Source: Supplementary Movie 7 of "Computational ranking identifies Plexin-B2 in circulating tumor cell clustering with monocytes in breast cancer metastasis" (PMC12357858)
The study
The authors ask whether the transmembrane protein Plexin-B2 (gene PLXNB2, or PB2) plays a part in how breast tumour cells associate with one another and with white blood cells. They lower or remove it in tumour cells and follow the cells in live-imaging clustering assays and in mice.

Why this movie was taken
It is the PLXNB2 knockdown (siPB2, a SmartPool mix of siRNAs) condition of a clustering assay on MDA-MB-468 human triple-negative breast cancer cells; companion movies show control siRNA and a single PLXNB2 siRNA. By the general protocol, cells are transfected twice, dispersed to single cells, and plated at 20,000 per well in 96-well plates coated with PolyHema, then imaged in an IncuCyte live-cell imager. The view is a single greyscale transmitted-light panel with no fluorescent marker. The paper counts two or more cells together as a cluster. Scale bar 300 µm; the printed field is 1.70 x 1.27 mm. There are 9 frames; no clock is printed and the frame interval is not stated.

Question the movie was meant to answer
How are PLXNB2-siRNA-treated cells arranged relative to one another over time, and does this change?

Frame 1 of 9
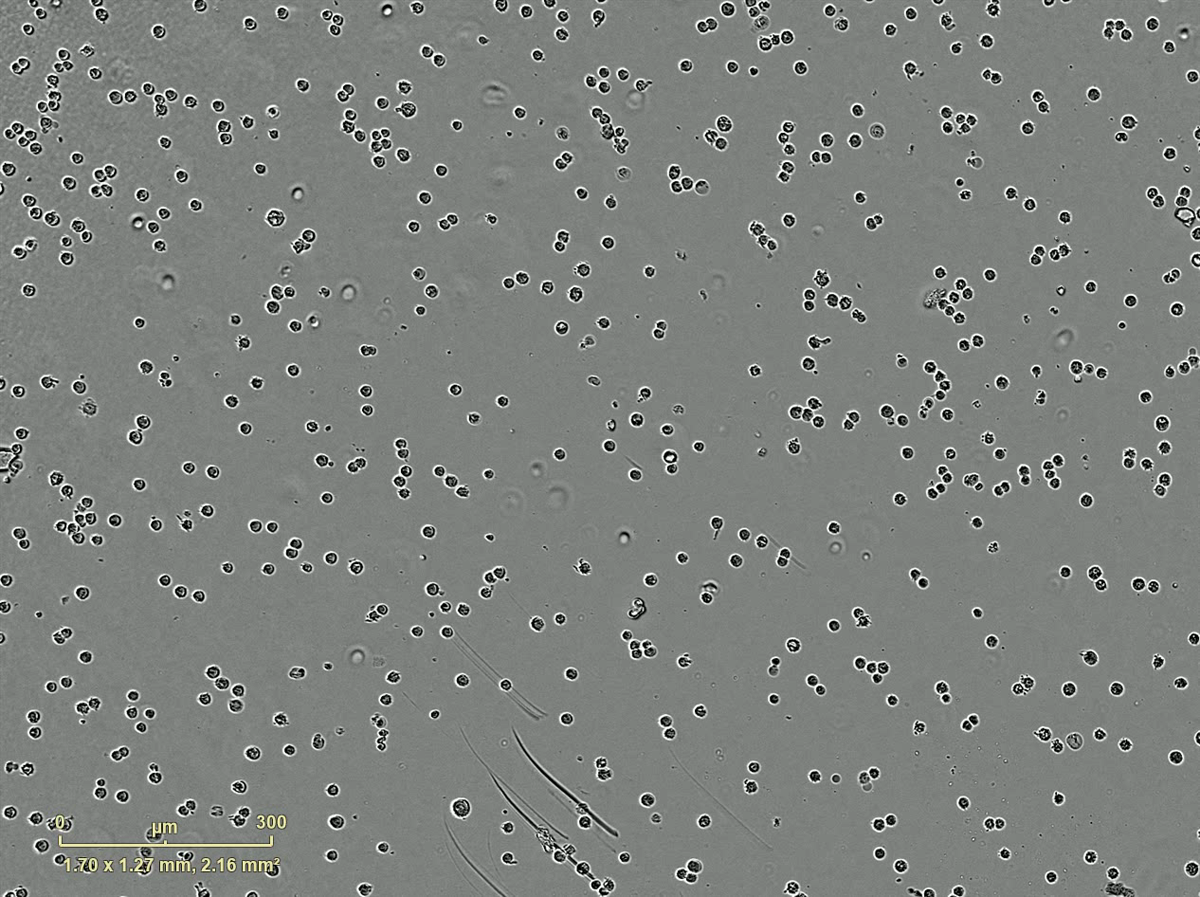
These are MDA-MB-468 breast cancer cells deprived of a substrate: PolyHema resists attachment, so the cells should remain rounded, and neighbours become their main source of adhesion. In suspension, such cells typically meet by settling, drift and membrane movements, then hold on through adhesion molecules. This line expresses E-cadherin (PMC5530912), yet in other work it forms only loosely adhered spheroids (PMC13116449), so tight compaction should not be assumed even with Plexin-B2 present. Plexin-B2 is a semaphorin receptor that signals through its intracellular GAP domain and Rho-activating partners; in human stem cells its loss makes colonies less cohesive (PMC8517024). The experiment asks whether cells with PLXNB2 knocked down can still build and keep contacts, a process relevant to circulating tumour cell clusters.

At the start, the cells are rounded and spread evenly over the field, with no spreading on the floor. About half are single; the rest sit in pairs and short chains or groups of about three to six, which count as clusters by the paper's definition. Cells touch more often than a random scatter of this many would give, so incomplete dispersal or early adhesion probably adds to chance meeting. Contacts look narrow and uncompacted. A few blurred discs lie out of the focal plane, probably bodies still settling. Some cells have knobbly, blebbing surfaces, and scattered pale or fragmented bodies suggest that a minority are stressed or dying, possibly from handling or loss of attachment.

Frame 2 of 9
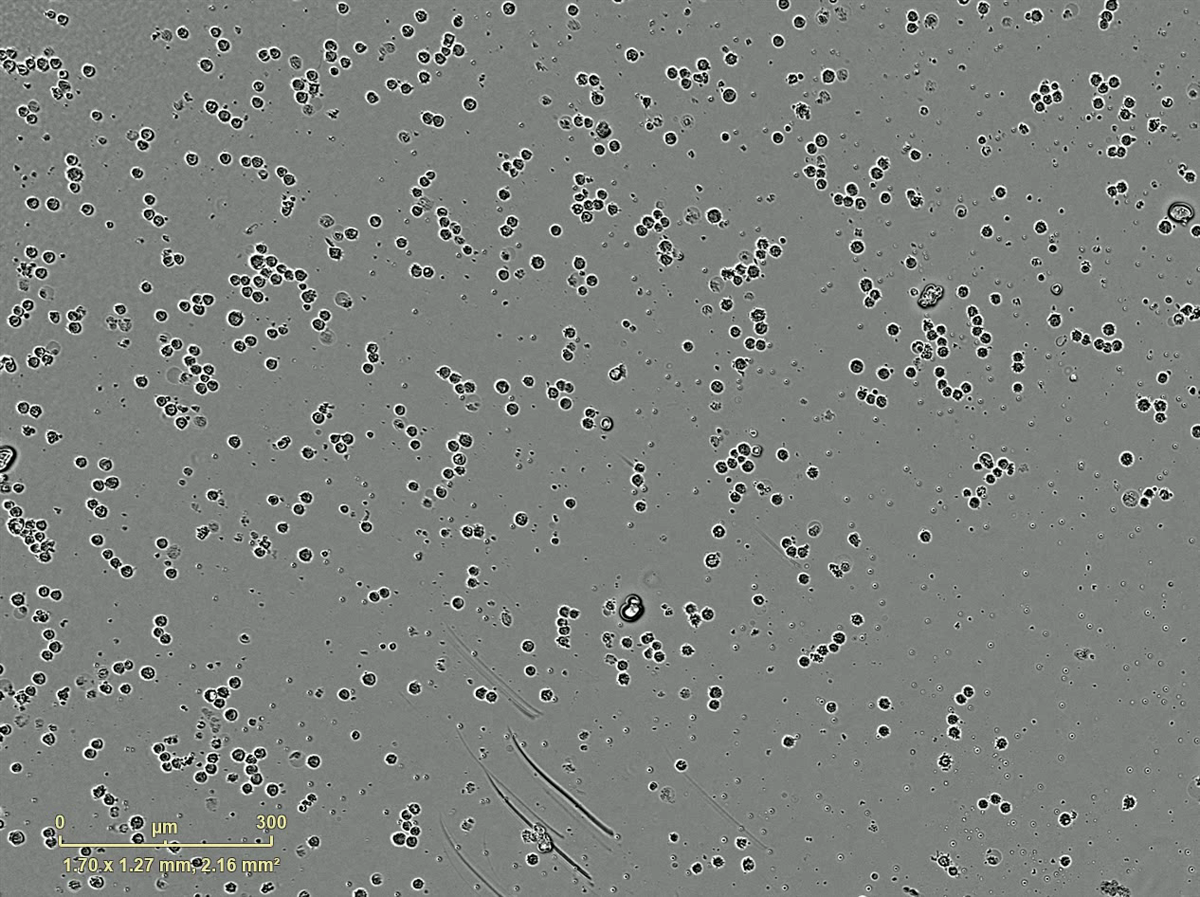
The cells are gathering into larger but still loose groups while some of the population dies. In place of mostly singles, pairs and small chains, several irregular clusters now hold about six to ten cells, and one branching group holds roughly fifteen, though many singles and pairs remain. Cells have been displaced too far to follow individually, so drift or swirling of the medium over the non-adhesive surface probably brought many of them together, with surface adhesion then holding some contacts. Members still keep round, bead-like outlines, so any junctions have not yet pulled the groups into compact masses.

More pale, low-contrast bodies and irregular fragments now lie among or against the intact cells. These are probably apoptotic debris and cells that have lost membrane integrity, consistent with anoikis (death from lost attachment) or transfection and dispersal stress. Not every new speck is a cell fragment: many tiny ring-like ones are stuck to the well floor and are probably deposits or droplets. Control-siRNA cells in the companion movie show the same bead-like packing and debris at this stage, so neither is a sign of PLXNB2 loss by itself.

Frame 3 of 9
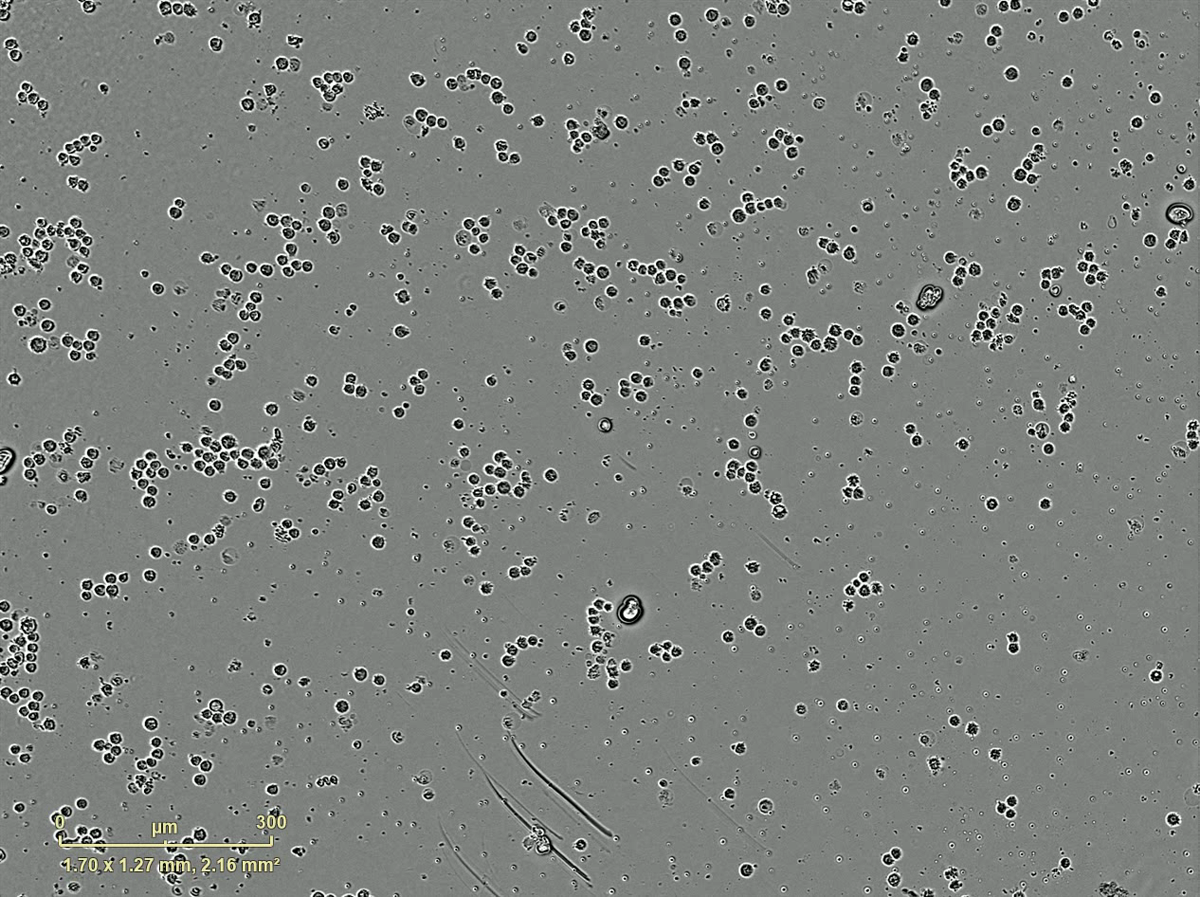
Clustering continues by loose joining: small groups are meeting and adding to one another, but not tightening. The largest aggregate is now an elongated, irregular raft of about twenty cells, with a separate group of about ten beside it; many other groups hold four to ten, and singles and pairs persist. Nearly all the cells have changed place while scratches in the well floor stayed put, which supports the earlier idea that unanchored cells are carried by the medium rather than crawling. The lower right quarter, as full as its neighbour at the start, has lost roughly two fifths of its cells, while the upper left has gained. Such bulk transport crowds cells together and so probably sets how often they meet; the control-siRNA field shows the same drain from the same quarter, so the flow does not depend on knockdown.

Members are still round and bead-like, joined at narrow contacts in chains and open branches. Adhesion may be holding some contacts, but junctions and cortical tension have not merged outlines or rounded up the groups. Weak adhesion after knockdown is one explanation, early timing another, and control cells look equally bead-like. The control has, however, already built a loose network of more than two hundred cells in its most crowded part. Pale, granular cells and fragments persist, some lodged against clusters, so dying cells may be taken into them.

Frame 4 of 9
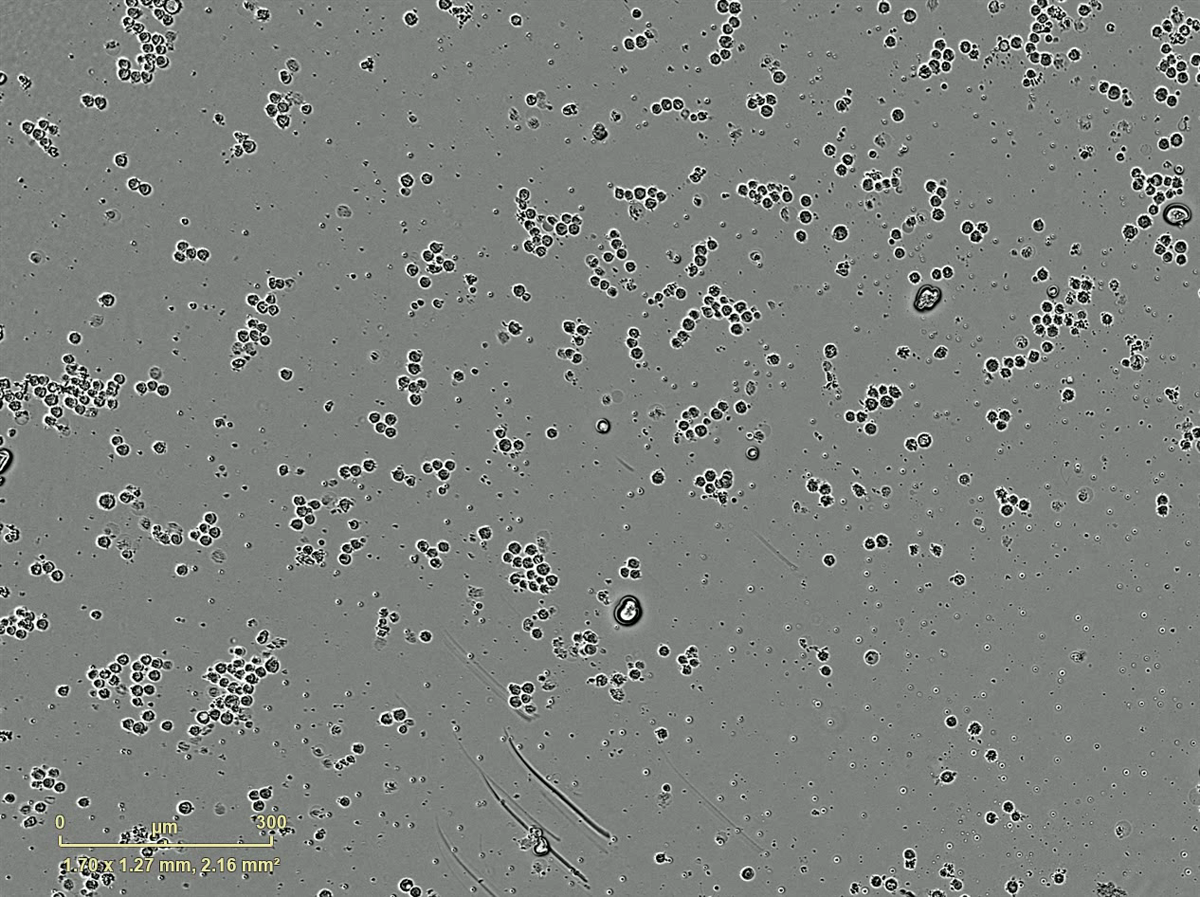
The cells continue to gather, increasingly as group joining group. A raft of at least thirty cells now lies at the left edge, and a second of about twenty-five sits lower down beside a more open group of about fifteen. Singles and pairs are fewer but have not gone. The cells have again moved too far to trace which groups merged, and some may have drifted in from outside the field.

The newer groups are several cells across rather than single-file chains, so each cell touches more neighbours. That would give weak contacts more chance to hold, and could be an early step toward compaction, but nearly all members keep separate round outlines and ragged edges with gaps. Cell-cell junctions have therefore not visibly drawn the rafts tight. Pale, granular bodies lie within and along the larger rafts, strengthening the idea that dying cells are carried along or trapped. Without the control, the looseness cannot be assigned to PLXNB2 knockdown.

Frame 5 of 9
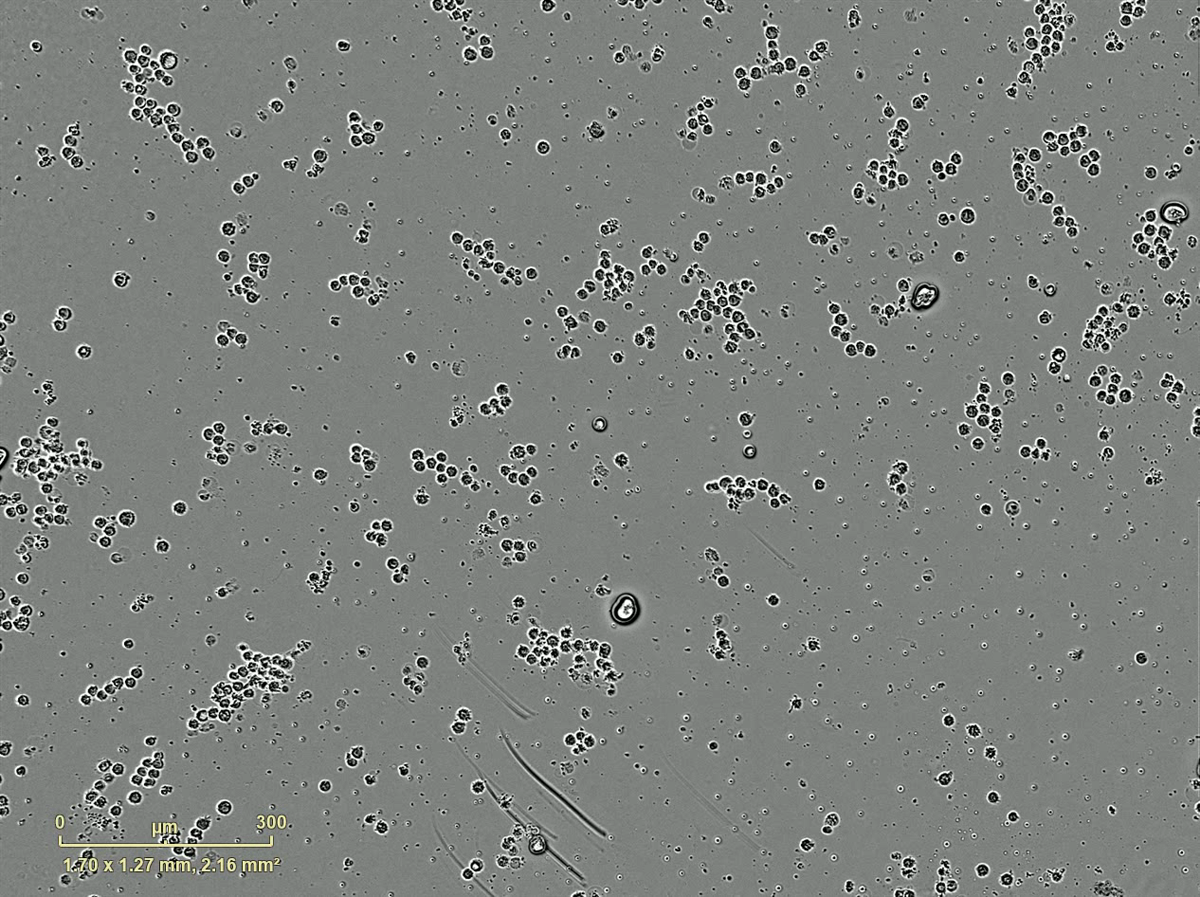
The cells go on gathering by group joining group, while existing groups are carried along and reshaped. Separate clusters are fewer than before by roughly a seventh. Near the middle, the compact group of about fifteen appears to have drifted down about 100 µm and met the small groups beneath it, making an open raft of about twenty-five with an arm of looser cells. Another raft of about twenty-five lies above it. Joining of whole groups rather than single cells therefore still builds the larger aggregates.

Near the upper left, a group with an unusually large cell at its edge has shifted down by about five cell diameters while staying together, now trailing a chain. If it is the same group, its contacts resist gentle drift, which suggests real adhesion rather than chance touching.

The two biggest rafts, each roughly thirty cells, look denser: cells crowd or overlap in their cores and outlines are harder to separate. Early junction-driven tightening could do this, but so could stacking or trapped dying cells, since pale, granular bodies and fragments lie among them. Their edges remain ragged and bead-like.

The open group of about fifteen is no longer beside the lower raft; separate smaller groups lie around and below its former place, so it may have drifted and broken apart. Loose contacts probably remain reversible, but knockdown cannot be assigned as the cause.

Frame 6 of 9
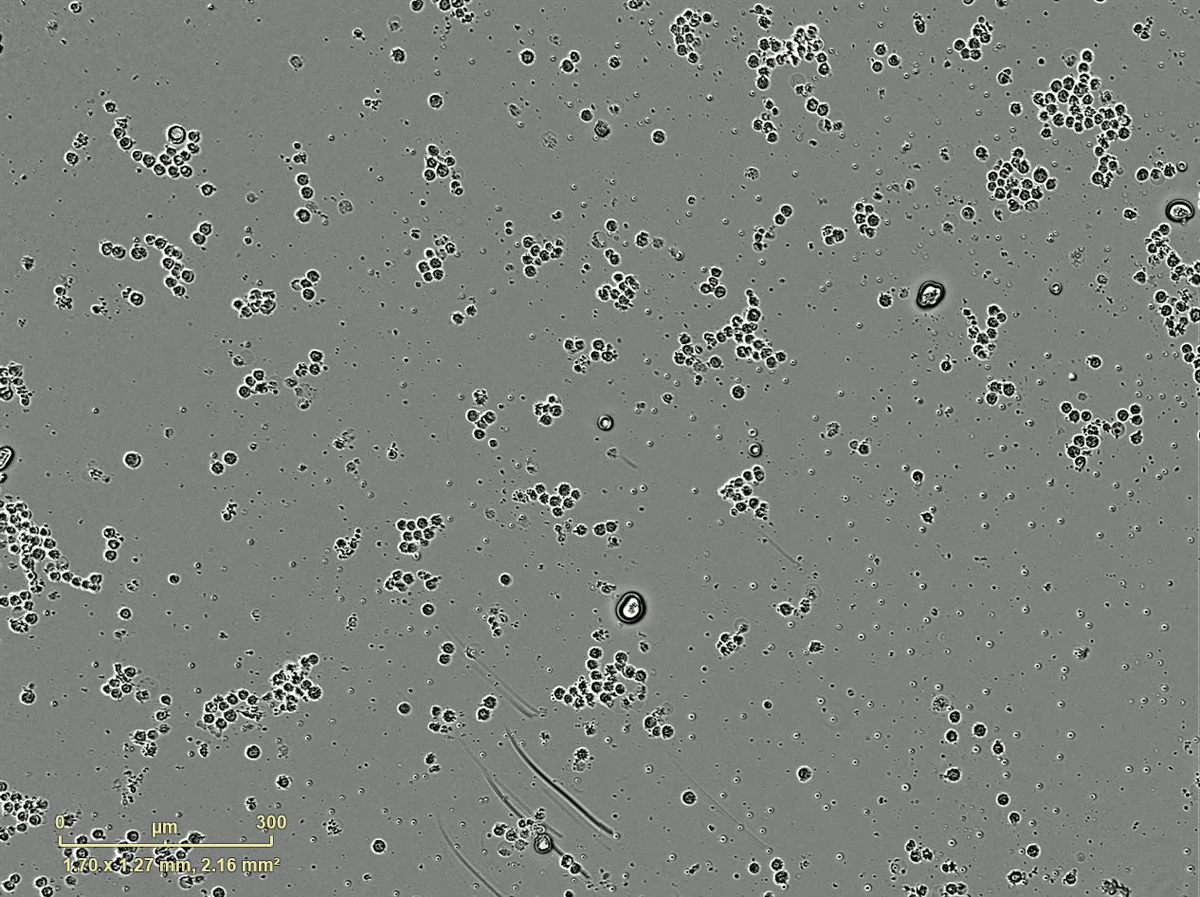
The cells keep exchanging neighbours, with joining and separation going on together, so the clusters are still loose and open to remodelling. Near the upper right, smaller groups and chains have given way to an open raft of roughly thirty-five to forty cells beside a rounder group of about twenty, probably through drift and group-to-group contact. On balance joining is ahead: groups of ten or more now hold well over a third of the cells, up from about a quarter.

The lower raft has gone the other way. If it is the same raft, it has drawn out into two lobes of about a dozen cells each, linked by a narrow strip containing pale, granular bodies. This weakens the earlier suggestion that its dense core was tightening through junctions; stacking and trapped dying cells fit better, and dead cells may make weak links.

The group with the unusually large cell has moved down again and turned, keeping a core, though its trailing chain seems partly detached. Some contacts therefore probably hold while others give way. Most members remain round and bead-like, without visible compaction, and singles persist. Control-siRNA rafts also change shape between frames, so remodelling itself is not peculiar to knockdown.

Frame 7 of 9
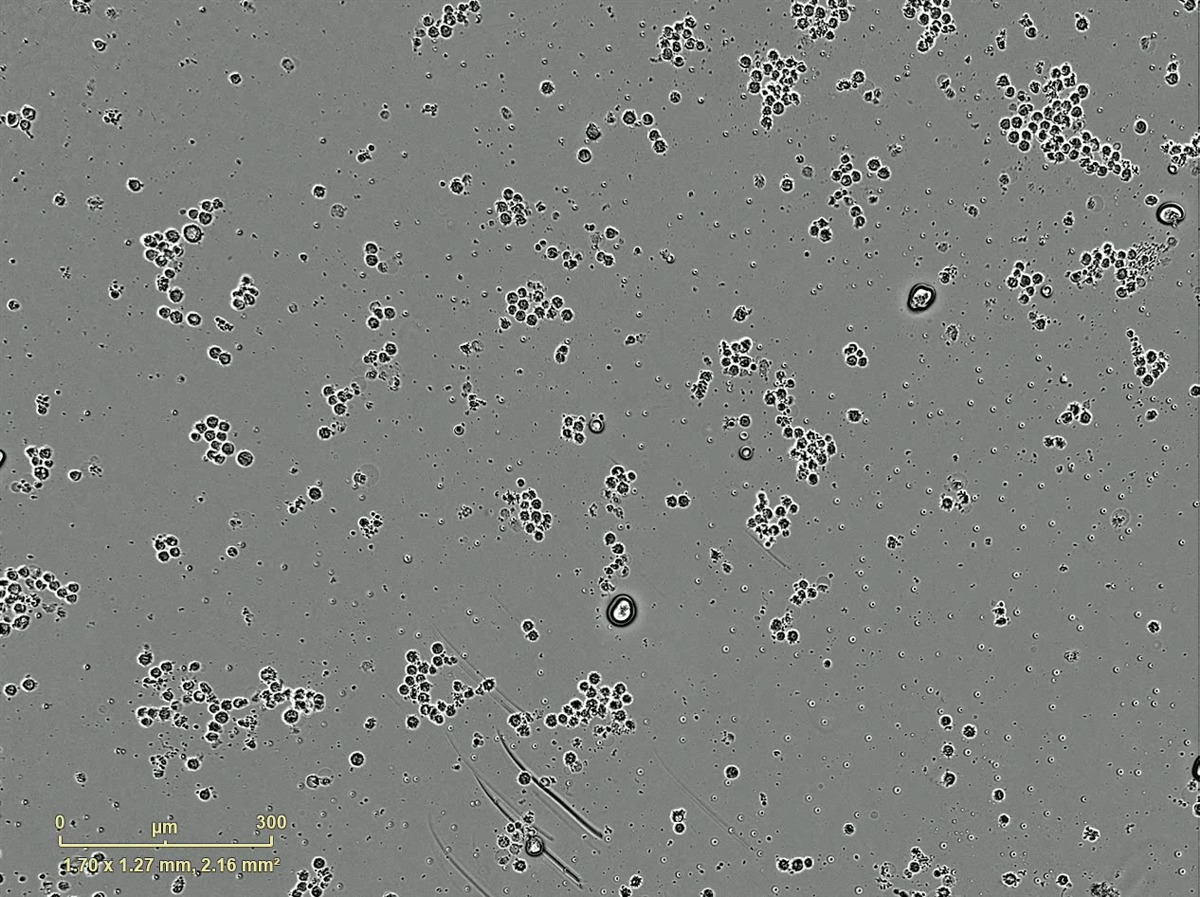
The cells are still joining into bigger groups, but adhesion is not pulling those groups tight. Near the upper right, the open raft of thirty-five to forty and the rounder group beside it have given way to one elongated raft of roughly fifty cells. The two probably merged, yet cells remain round and gaps remain inside, so contact area has hardly grown.

The lower-left lobes have loosened into a wide, ragged network of about thirty cells, supporting the view that contacts can slip or release. The group with the unusually large cell has moved down again and reshaped, but the large cell still has close neighbours, so some contacts probably persist through drift.

Death continues alongside clustering: a fan of granular fragments now lies against a group near the right edge, and several granular bodies have swollen, translucent rims. These probably mark late membrane failure after apoptosis, or necrosis. Control-siRNA clusters also hold granular, dying cells, so whether death is more frequent after PLXNB2 knockdown would need counting with a viability dye.

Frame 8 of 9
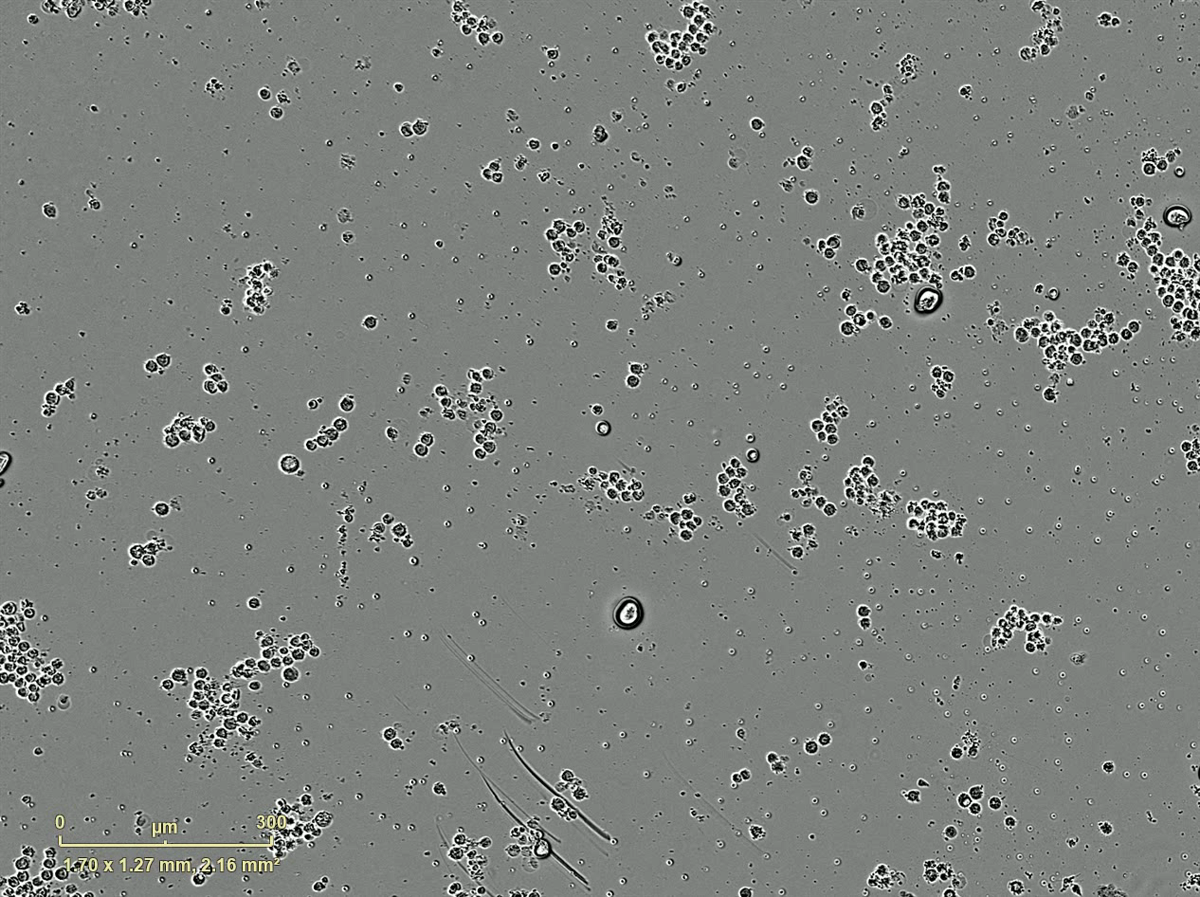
Clustering has levelled off: large aggregates persist and change shape, but the share of cells in big groups has not clearly risen. Fewer intact cells are now countable in view, about a fifth below the mid-movie peak; death, stacking and drift out of the field could each contribute. Three rafts, each roughly thirty or more cells, now occupy the right side, one running out of view. Drift prevents matching them to the earlier elongated raft, which may have split or left the field. The lower-left network has drawn back into a narrower, denser two-lobed raft, suggesting that loosening is reversible too. A somewhat enlarged cell sits at the lower edge of its upper lobe, as one did in the two frames before, so some contacts there probably lasted.

An unusually large cell now lies alone elsewhere, with a short chain and a small group nearby. If it is the one followed earlier, its contacts have failed, but it would have travelled about 350 µm, more than twice any earlier step, so it may be another cell.

One group of about twenty, right of centre, is rounder and tighter than most, perhaps an early local sign of compaction, though its members remain distinct and overlap or debris could contribute. Granular remains still cling to several groups, so dying cells stay part of these aggregates.

